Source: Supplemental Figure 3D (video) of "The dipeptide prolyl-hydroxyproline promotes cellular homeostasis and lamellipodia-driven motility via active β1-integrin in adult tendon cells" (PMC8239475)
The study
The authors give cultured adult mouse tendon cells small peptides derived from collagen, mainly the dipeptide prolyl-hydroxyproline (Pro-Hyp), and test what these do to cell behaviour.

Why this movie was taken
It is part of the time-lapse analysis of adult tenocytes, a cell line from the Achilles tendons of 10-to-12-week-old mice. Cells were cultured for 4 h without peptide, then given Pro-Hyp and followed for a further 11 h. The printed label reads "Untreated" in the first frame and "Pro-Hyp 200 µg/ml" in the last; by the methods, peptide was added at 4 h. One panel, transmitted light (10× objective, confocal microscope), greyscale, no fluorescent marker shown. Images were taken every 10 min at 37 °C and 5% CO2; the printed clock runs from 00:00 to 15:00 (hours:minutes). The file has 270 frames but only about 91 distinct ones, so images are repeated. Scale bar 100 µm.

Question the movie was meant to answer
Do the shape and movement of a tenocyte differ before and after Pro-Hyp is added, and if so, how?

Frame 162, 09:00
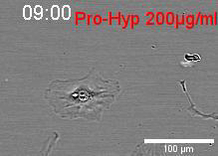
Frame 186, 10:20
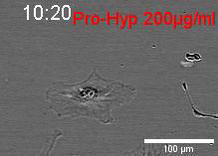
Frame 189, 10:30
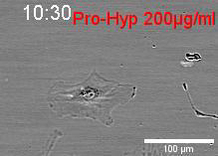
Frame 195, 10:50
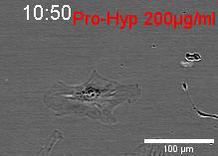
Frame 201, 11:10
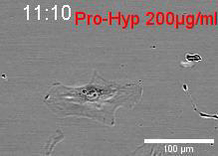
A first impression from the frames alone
Elongation speeds up late and shows no plateau at the end. Length goes from about 105-110 µm at 09:00 to about 150 at 12:00 and about 240 at 15:00. Each 3 h stretch multiplies length by roughly the same factor instead of adding the same amount, so the rate about doubles from ~15 to ~30 µm/h. A simple on-switch by Pro-Hyp would predict prompt elongation that slows down. A lag of about 5 h followed by acceleration suggests positive feedback (inference): alignment of contractile bundles and lateral retraction could direct more protrusion to the ends. New gene expression or matrix deposition could also account for the lag. Spontaneous polarisation remains possible, because shape was already changing before 04:00 and this is one cell.

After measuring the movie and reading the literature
Late-stretching tendon cell: two ends, staggered starts
One peptide-treated tendon cell barely lengthens for about four hours and then stretches faster and faster, mainly because its left end begins to advance about an hour and a half to two hours after its right end, so the speed-up does not by itself show a self-accelerating process.

This is one cell, and neither the cause nor a link to Pro-Hyp can be tested in it. The late speed-up itself is real. I read both tips in each 10-min image from 09:00 and checked them with an automatic edge detector. Length is about 91 µm at peptide addition, 97 at 08:00, 110 at 09:00, 156 at 12:00 and 244 at 15:00; the detector gives 110, 155 and 241 for the last three, with slopes of about 3, 16 and 25 µm/h for 04:00-08:00, 09:00-12:00 and 12:00-14:20. Repeated frames and drift do not explain it. A straight line from 09:00 is rejected, but 'same factor every three hours' is too specific: quadratic and exponential fit equally well, a hinge too before 14:20, and exponentials fail once the slow early phase is included.

Separating the ends changes the reading. The left end is still until about 10:30, then advances at 5-7 and later 9 µm/h; its acceleration appears in all manual and automatic traces. The right end starts at about 09:00 and averages 14-15 µm/h to 14:20 without clear acceleration, although it is uneven and some axis and start choices prefer a slight curve. To 14:20 about three quarters of the rise in rate comes from the left end. In the last 40 min the left stops while the right bursts and reaches a piece of debris, so total length has no plateau although one end does.

Acceleration of total length therefore does not require feedback between bundle alignment, narrowing and protrusion. Feedback is not excluded: the cell narrows and the left end itself speeds up. Spreading fibroblasts are known to become long and bipolar through two opposite protrusions, together or in sequence, and models contain the loop.

The pattern appears in 0 of 3 other treated films and 0 of 1 control, which gains about 20 µm in 11 h. One result goes the other way: in mmc3, already a spindle before peptide, the right tip moves slowly from about 04:40 and then faster from about 08:40, as a neighbour arrives. Late faster advance may thus be commoner than this one cell, or reflect contacts. Two treated cells stay broad.

The paper shows this cell at 04:00 and 15:00 and reports elongated protrusions at 11 h after treatment; the supplement page holds only the movie legend. I found no length curve or per-end rate. What is new is a measurement detail of a known kind of event. Per-tip traces from the many filmed cells would decide.

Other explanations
1. Positive feedback between bundle alignment, narrowing and end protrusion. For: the cell narrows (fitted minor axis about 44, 39, 33 px at 9, 12, 15 h, a check, approximate because segmentation loses tips), the left tip accelerates, mmc3's tip speeds up, and the loop exists in a model (PMC7482025). Against: the right tip shows no clear acceleration after onset and the left stops when the cell is longest. About 0.25.
2. Delayed Pro-Hyp response (expression, matrix, slow ERK). For: mean phospho-ERK in treated tenocytes is highest at 24 h (Fig. 5A; only that bar is marked significant); mmc3's tip is slow for hours, then fast. Against: active beta1-integrin contacts are already raised at 6 h (Fig. 7A); mmc3's tip begins moving by 04:40; mmc5 and mmc7 make no spindle. About 0.25 as a contributor.
3. Spontaneous polarisation tied to time since plating. For: mmc3 was a spindle before peptide; control elongates slightly. Against: the one control gains only about 20 µm. Not testable; about 0.4, compatible with the best explanation.
4. Contact or free space (debris, neighbours) speeding tips. For: both the last burst here and the faster phase in mmc3 coincide with an object or neighbour. Against: acceleration here is present before 14:20. Part of the end only; about 0.3.
5. Artefact (drift, repeats, scale, invisible tips). Checked; below 0.05. Probabilities overlap.

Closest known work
Nearest: PMC7463699 (opened by passages): spreading Rat2 fibroblasts form two distal protruding edges; FAK-depleted cells become long and bipolar by continuous protrusion at opposite sides, or by the front halting and the old rear starting to protrude. Same: two-ended elongation, together or in sequence. Differs: tens of minutes after attachment, FAK loss, no Pro-Hyp. Left as new: only the per-end rates over hours in one Pro-Hyp-treated tenocyte. PMC7482025 (opened by passages): model with adhesion stabilisation, lateral retraction and feedback; simulated. PMC3810461 (opened by passages): fibroblasts become more bipolar over time even without stretch; 3 h. PMC8239475 (source, opened): endpoint of the same cell. PMC13591663, PMC6982277 (not opened, search openings only): Pro-Hyp on equine tendon constructs and skin-fibroblast growth.

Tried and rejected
Whole-cell segmentation lost thin tips, so it was not used for length or area. The first edge detector failed after 13:00 because the cell entered its background zone; fixed in a check. Rejected: exponential over 4-15 h (AICc 233 against 102 quadratic), baseline-plus-exponential (148 against 102), linear over 9-15 h, and acceleration only from debris contact (it remains to 14:20). My own first statement that mmc3's tip advances steadily was withdrawn after a check, and 'constant' right tip was weakened to 'no clear acceleration after its start' after a check.

